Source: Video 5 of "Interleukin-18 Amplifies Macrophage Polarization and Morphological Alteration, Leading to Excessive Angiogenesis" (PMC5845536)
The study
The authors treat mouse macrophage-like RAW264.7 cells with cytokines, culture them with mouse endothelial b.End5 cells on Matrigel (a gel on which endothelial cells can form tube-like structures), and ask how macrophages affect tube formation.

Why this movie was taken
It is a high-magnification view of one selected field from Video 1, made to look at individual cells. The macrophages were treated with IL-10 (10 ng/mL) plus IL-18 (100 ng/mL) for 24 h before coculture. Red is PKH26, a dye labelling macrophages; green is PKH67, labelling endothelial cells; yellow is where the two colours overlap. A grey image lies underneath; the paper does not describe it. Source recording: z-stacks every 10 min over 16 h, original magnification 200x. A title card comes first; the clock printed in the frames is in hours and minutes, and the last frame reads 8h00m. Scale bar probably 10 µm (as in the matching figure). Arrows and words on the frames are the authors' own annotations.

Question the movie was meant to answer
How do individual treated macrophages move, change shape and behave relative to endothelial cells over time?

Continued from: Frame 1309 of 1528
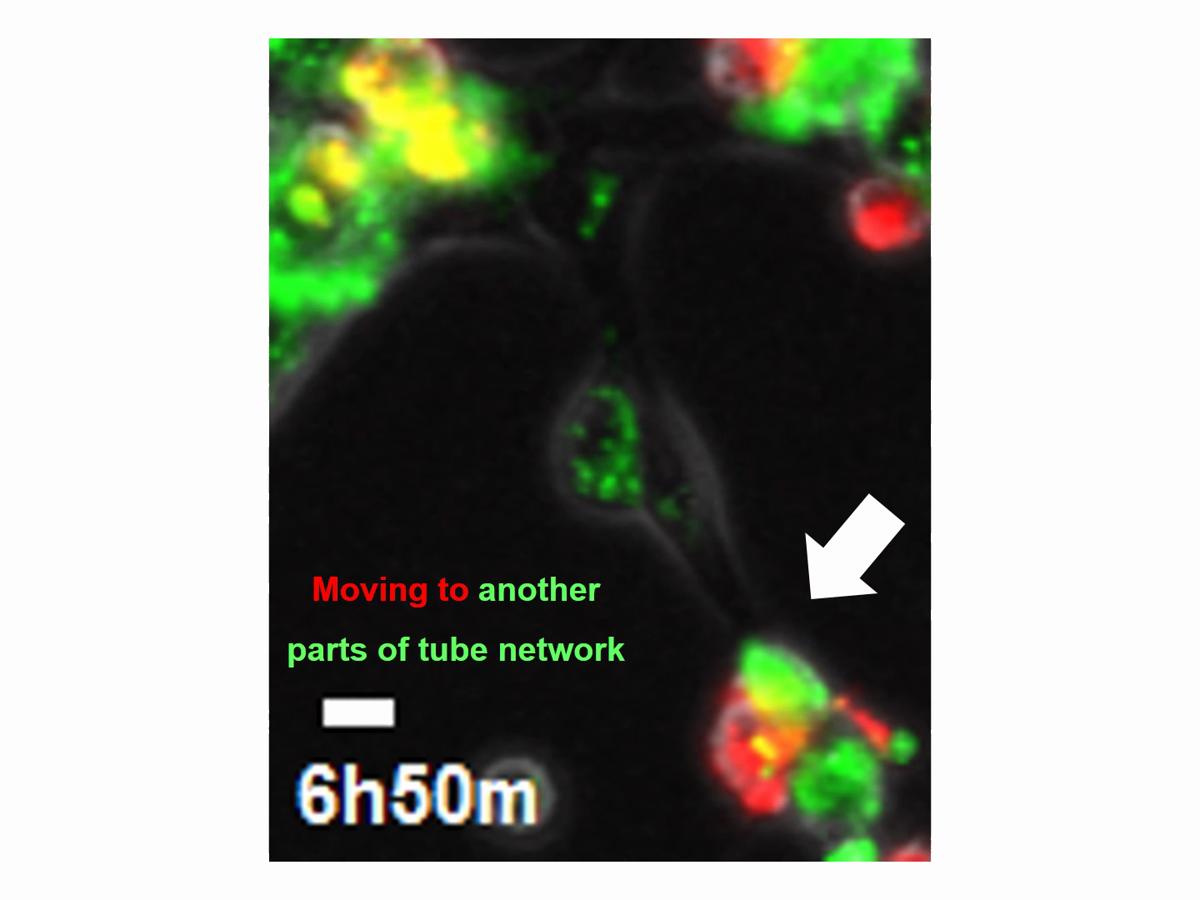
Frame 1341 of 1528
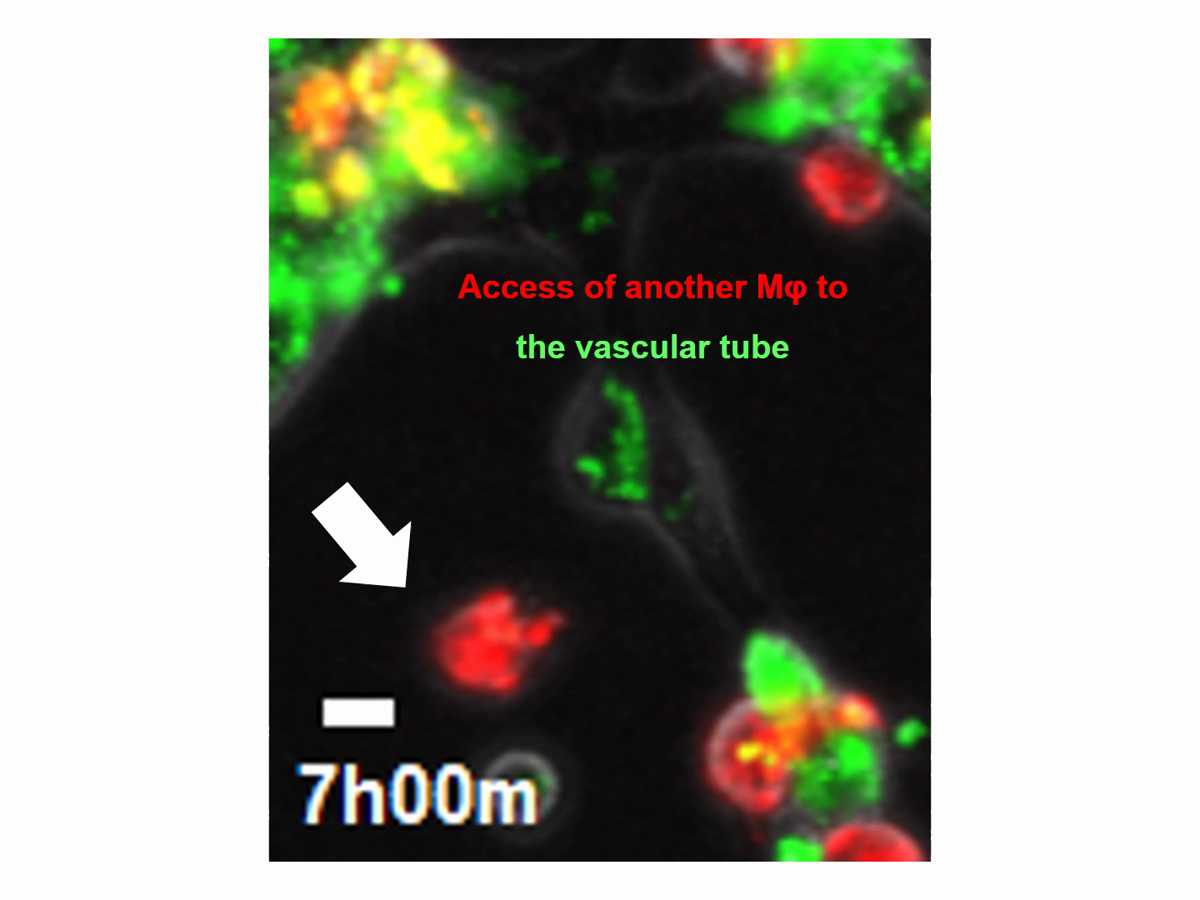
A newcomer, called the second macrophage from here on and distinct from the one in the bright cluster, arrives in the open gel as the first stays with the bright endothelial pair. It pushes a short process toward the cord but has not touched it, so the authors' "access" is at most an approach. It was outside this field at 6h50. In the wider recording of the same coculture, the only unattached macrophage nearby crosses the gel in this direction at about 2 µm/min until 6h50. If this is the same cell, it then covered about 55 µm in ten minutes, which suggests drifting or rolling more than crawling. Almost no PKH67 overlap is visible in it now, but that wandering cell carried a compact PKH67 spot at 6h50, so it may already hold endothelial material from an earlier contact.

The first macrophage rounds up, and its broad overlap clears from the pair's near cell, confirming stacking there; a band remains where the cells meet. A compact spot persists inside it, strengthening the case for carried endothelial material.

The former partner stays teardrop-shaped within the cord, now at least 20 minutes after release. Its PKH67 gathers again on the dim-cell side without the macrophage, so earlier suggestions that macrophage pull caused this are weakened; endothelial polarisation or vesicle traffic fits better. Near another cluster, the separate macrophage moves against the endothelial outline.

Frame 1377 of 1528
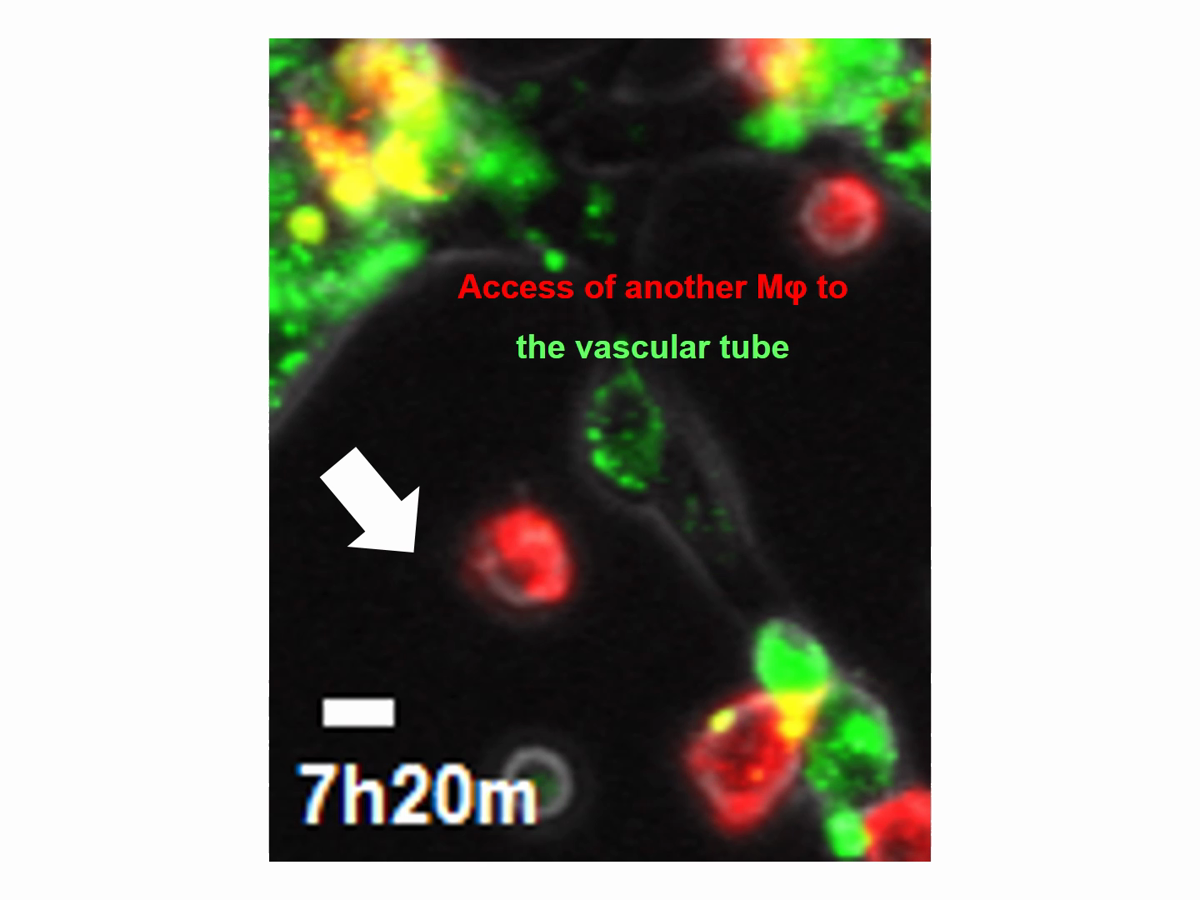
The second macrophage now crawls toward the cord. It covers roughly 14 µm in 20 minutes, about 0.7 µm/min, closing much of the gap to the teardrop-shaped former partner without touching it. At 7h10 its process has become a tapered pseudopod pointing cordward. By 7h20 this is withdrawn and the body has rounded up nearer the cell, consistent with actin-driven extension followed by contraction. Endothelial cues may guide it, but one track cannot separate chemotaxis from chance. This modest, protrusion-led pace contrasts with its sudden entry into the field, which probably relied on drifting or rolling over the gel before adhesion took hold.

The former partner's PKH67 spreads from its dim-cell side into puncta around a darker centre, possibly the nucleus, again without macrophage contact, supporting internal vesicle traffic. The cord persists some 40 minutes after release.

The first macrophage withdraws from over the bright pair and tapers toward the gel, keeping a contact with overlap. Its compact spot now lies well clear of that contact, further favouring carried endothelial material. The macrophage near the other cluster rounds and backs away slightly.

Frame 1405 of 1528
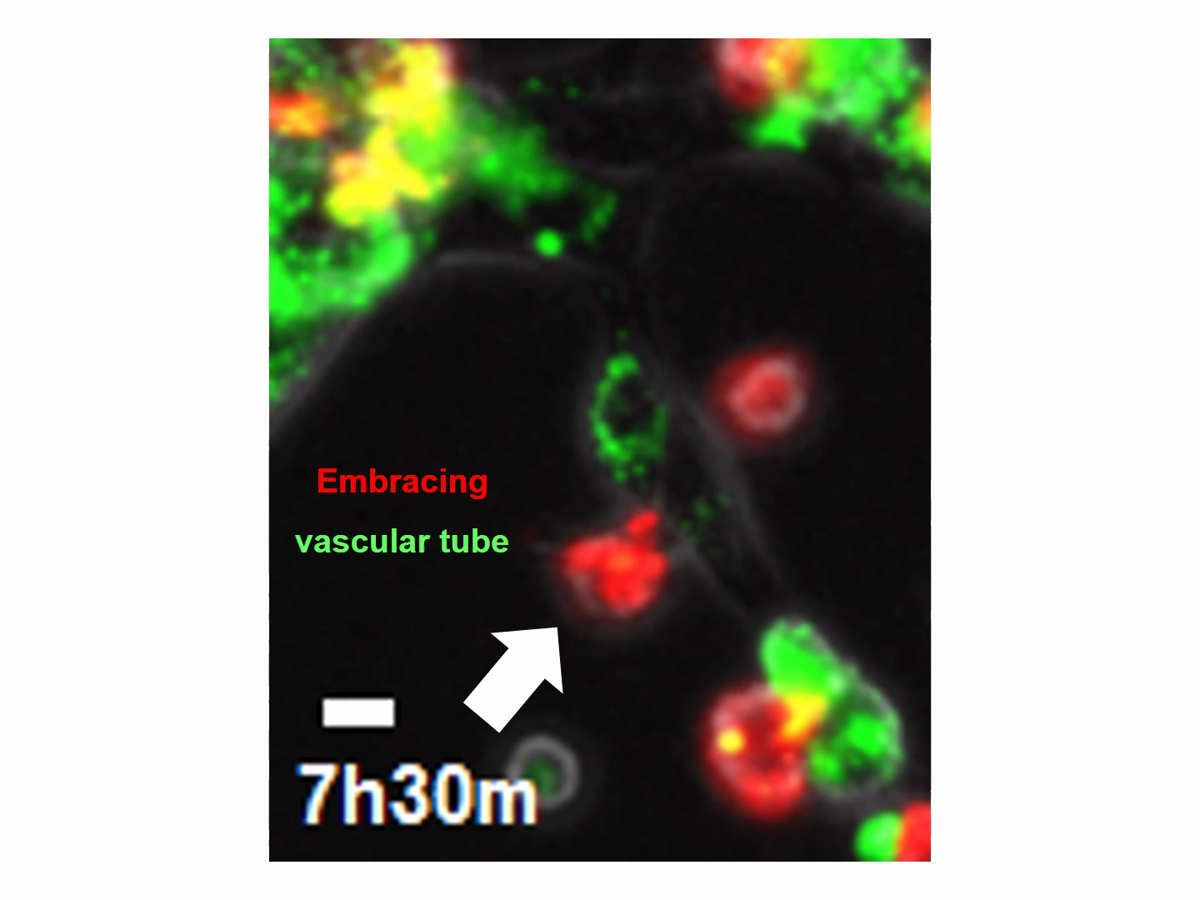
The second macrophage reaches the cord and attaches at the junction between the former partner's base and the dim cell. It covers about 13 µm in ten minutes, twice its earlier pace. It then sends a PKH26-rich lobe toward the partner and a thin, dye-poor process to the strand, so "access" is now shown. Two actin-driven protrusions anchoring on endothelium fit active grasping, but "embracing" overstates one-sided contact. The pale peak between them could instead be endothelial edge drawn out by adhesion. A faint overlap spot inside this macrophage, away from the contact, is too weak to call uptake.

The former partner narrows, and its PKH67 puncta form a ring around the probable nucleus, with some entering both tapered ends, consistent with further elongation along the cord.

The round macrophage now close to the cord's other side may be the one from the neighbouring cluster. If so, it moved about 27 µm without visible protrusions, suggesting drift or rolling. The first macrophage rounds up, keeping its endothelial contact and its separate compact spot.

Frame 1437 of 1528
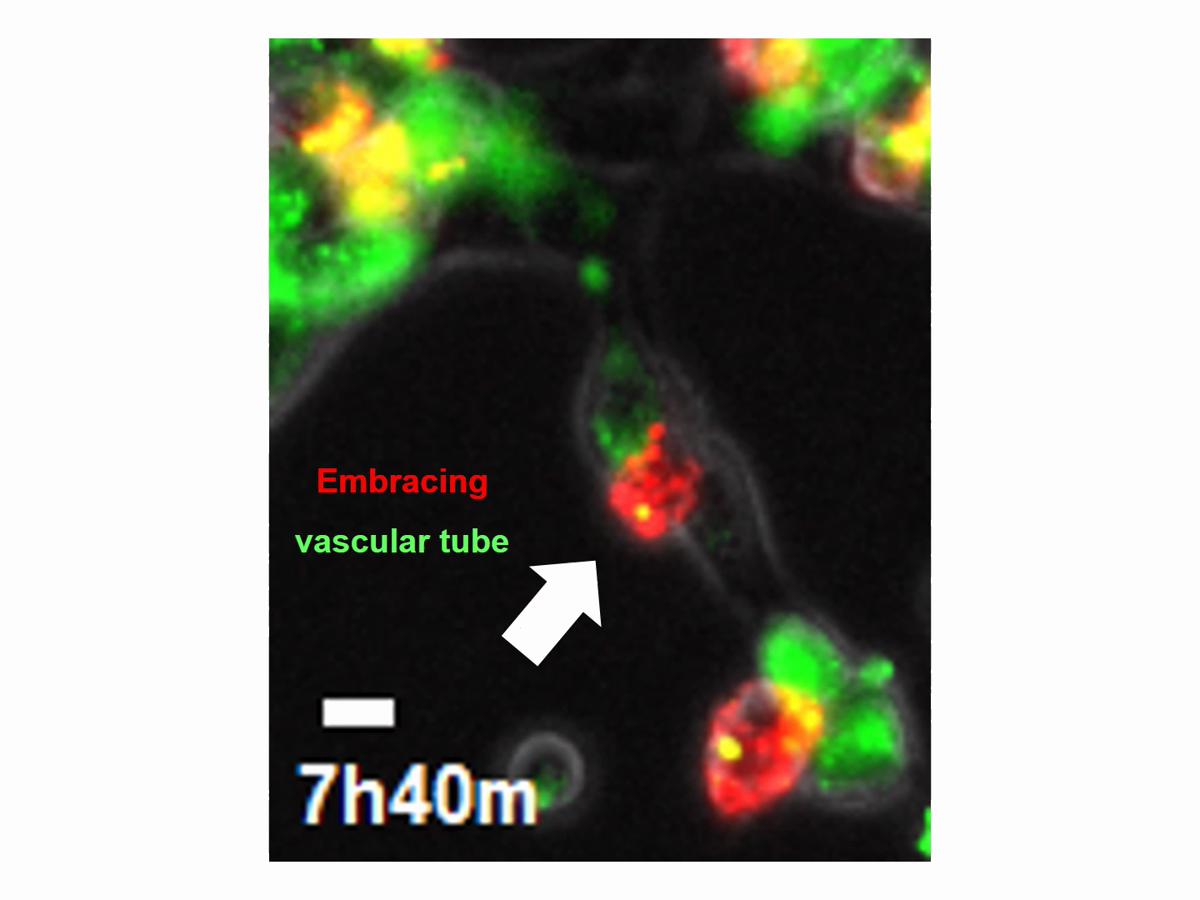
The second macrophage hauls itself from the cord's side onto the junction between the former partner and the dim cell, moving another 12 µm or so in ten minutes. Its two anchoring protrusions have merged into a compact, granular body, with only a short beaded process left along the partner, as if actomyosin contraction pulled the cell in over its endothelial adhesions. It now lies within the cord's outline but does not visibly encircle it, so "embracing" remains generous; no lumen is visible either.

The limited PKH67 overlap suggests mostly close apposition. One compact overlap spot near its rear, however, is several times brighter than the faint one seen at 7h30, so it may be endothelial membrane taken up since contact. A spot carried from an earlier contact and returning to focus, or an underlying dim-cell punctum, would look the same, so uptake is unproven. The partner's PKH67 ring is partly covered and blurred, perhaps by a focus change.

The round macrophage across the cord has gone, consistent with weak attachment. The first macrophage elongates with its compact spot intact, while overlap along its endothelial contact becomes granular, which could be stacking or exchange. A PKH67-rich particle shifts along the cord toward the partner.

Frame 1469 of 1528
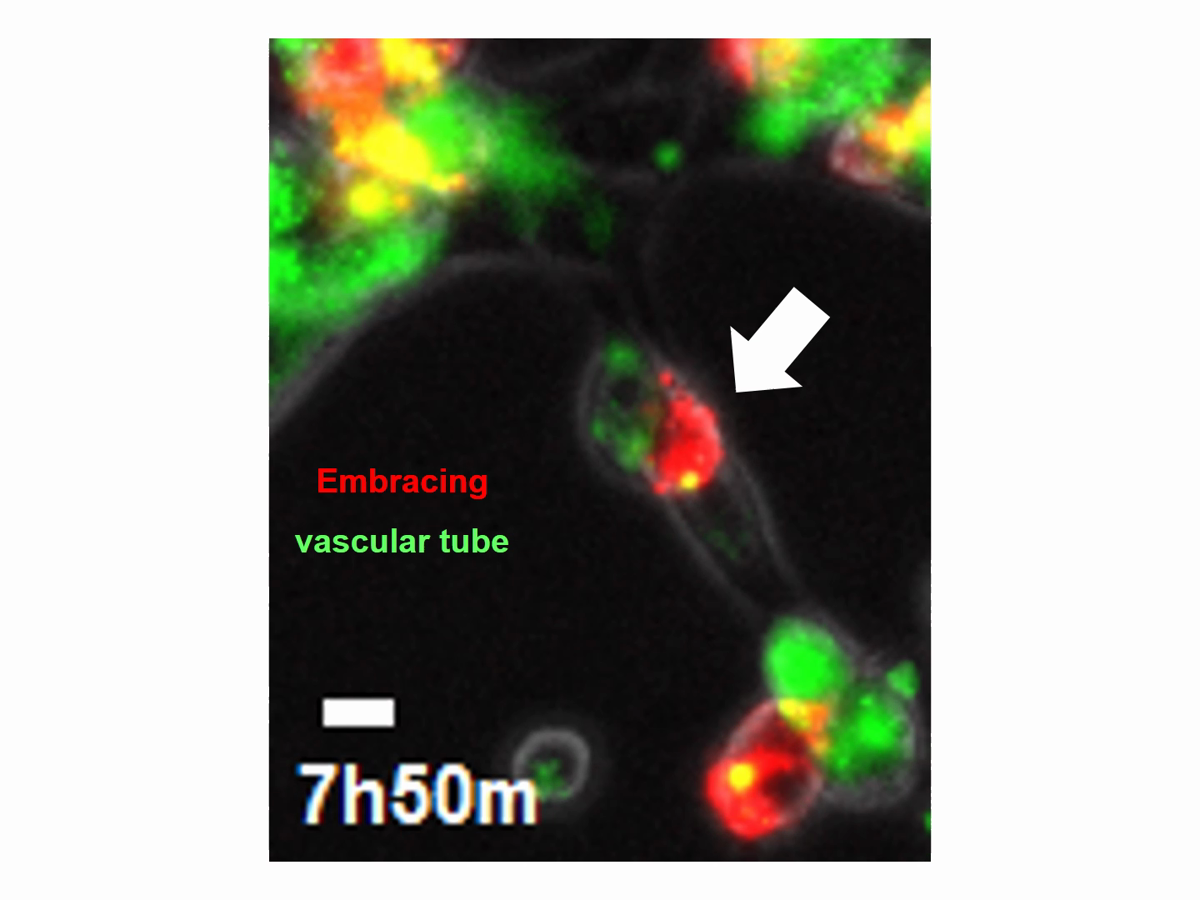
The second macrophage crosses the cord and settles along the former partner's other flank, shifting about 8 µm in ten minutes without leaving the endothelium. The ruffled pale edge seen there at 7h40 may have been its dye-poor leading lamella, into which actomyosin then pulled the body; an endothelial edge is also possible. The macrophage now lies flush with the cord's outline, with a short beaded process along the partner. It has touched both sides in turn, but full encirclement, and so "embracing", is not shown.

Its compact overlap spot travels with it while the dim cell's puncta stay put, so the spot is probably carried endothelial material rather than an underlying punctum. The uncovered partner is intact, its PKH67 ring clear again.

The first macrophage's contact overlap shrinks while its separate spot persists, so much of the former was stacking. The PKH67-rich particle near the partner is gone; a similar one lies farther away, which argues against steady transport along the cord.

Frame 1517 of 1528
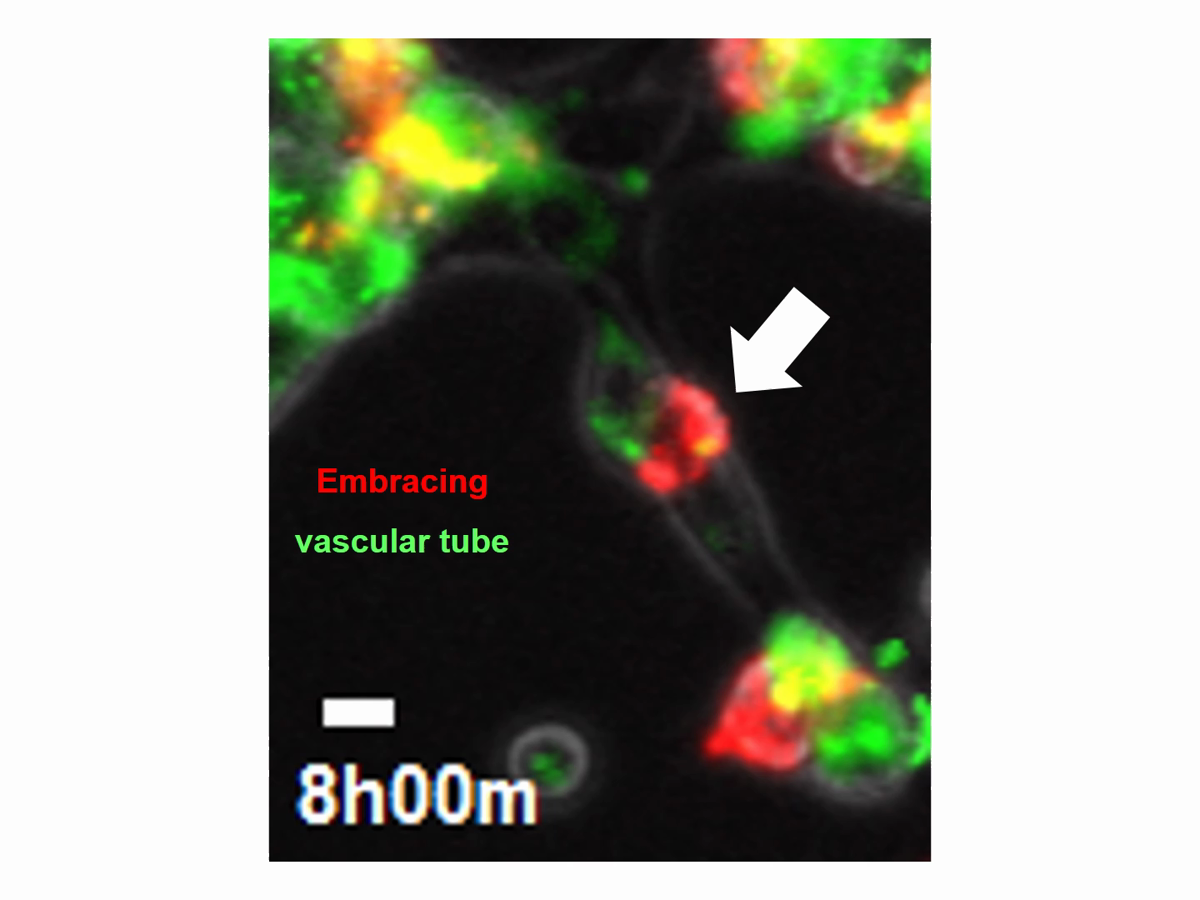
The second macrophage stops travelling and spreads across the cord, its body on one flank of the former partner and a PKH26-rich lobe now reaching the opposite edge. Actin-driven spreading over endothelial adhesions would explain this. Spanning the cord makes "embracing" more plausible than before, but wrapping around its depth, or around a lumen, is not shown. Its overlap spot, now dimmer, lies about 6 µm away on the outer flank, as a mobile vesicle could, although a different spot is possible.

The partner stays whole, with PKH67 drawn into its tapered end toward the large cluster, consistent with continued elongation. There, another endothelial cell shows dye around a dark, probably nuclear, centre, suggesting flattening at the cord's root.

The first macrophage leans over the bright pair while keeping a pointed foot in the gel. Broad overlap returns, probably stacking, and its separate spot is lost or masked, so its fate is unknown. The cord persists, but without a macrophage-free control its dependence on these contacts remains untested here.

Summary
PKH26-labelled macrophages shuttle between endothelial contacts by extending and withdrawing actin-driven protrusions, while b.End5 cells spread, polarise and link into a cord, probably under actomyosin tension. Both cell types start rounded. The first macrophage leaves its endothelial partner by 0h50, returns at about 1h00, and cups and releases it three times before 4h20 (with a shallower drape at 2h00) without engulfing it, probing the gel in between (2h20). By 4h50 the dim, probably endothelial, neighbour has lengthened at both ends and joined the spread cell to the bright pair. Between 4h00 and 6h00 the partner shifts about 15 µm toward the spread cell. The macrophage climbs onto the partner at 5h00, moves beside it by 5h10, stretches along the cord, and transfers to the bright pair by 6h50. The partner tapers into the cord, which persists without visible macrophage contact on that stretch for roughly 40 minutes. A newcomer macrophage, in open gel at 7h00, reaches the cord at about 7h30, crosses it, and spans it at 8h00.

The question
The movie answers this partly. It clearly shows treated macrophages changing shape, grasping and releasing endothelial cells, probing gel (frame 501), keeping contact beside the strand (1001), moving along it (1249–1309), and approaching and attaching (1341–1405). It supports "capturing" and "access". For "bringing", the partner does move into the cord while the macrophage touches it (about 11 µm relative to a nearby isolated cell), but the cord forms over the same period and the partner moves a further 5 µm or so by 7h00 as the macrophage leaves, so cord tension or the partner's own crawling may be the cause. "Keeping" is not shown, because the cord outlasts macrophage departure. "Bridge" describes the geometry, but the endothelial strand came first. At frame 1517 the macrophage spans the cord; encirclement and a lumen are not visible. In the companion wide-field recording with untreated macrophages, cords also appear by about 4 h, and dye overlap rises much as it does here. With single fields and no macrophage-free endothelium, this movie cannot show that IL-10 plus IL-18 causes this behaviour or that it promotes tubes.

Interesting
First, compact PKH67 overlap stays inside macrophages after separation (0h50) or away from contacts (7h00–7h20), and a bright spot appears in the newcomer within about ten minutes of attachment (7h40). This could be trogocytosis or vesicle uptake. RAW264.7 cells do acquire sub-micron puncta within minutes from antibody-coated B cells (PMC3022012), although no antibody is present here. I am moderately confident of transfer, but not of its route. One macrophage already carried such a spot at 0h00, and the newcomer may have carried one before reaching this cord, so not every spot dates from a contact seen here. Genetically encoded membrane and cytosolic reporters, confocal sectioning and actin inhibition would help separate these from passive dye exchange.

Second, three cups open without engulfment. The macrophages may be probing adhesively, perhaps because "eat me" signals are weak or CD47–SIRPα inhibits uptake; for antibody-coated targets, a soft cell cortex also favours nibbling over engulfment (PMC12716991). I am confident engulfment was not completed, but the mechanism is a guess. Imaging F-actin while blocking CD47 or integrins, or stiffening the endothelial cortex, would test it.

Third, an outlined, weakly labelled cell, followed as the same cell throughout in the wider recording, stays round in isolation for 8 h, while the partner, touching macrophages and endothelium, joins the cord. Contact may promote spreading, or the isolated cell may be unhealthy. My confidence is low. A viability dye and tracking of many cells, with and without macrophages, would distinguish these.

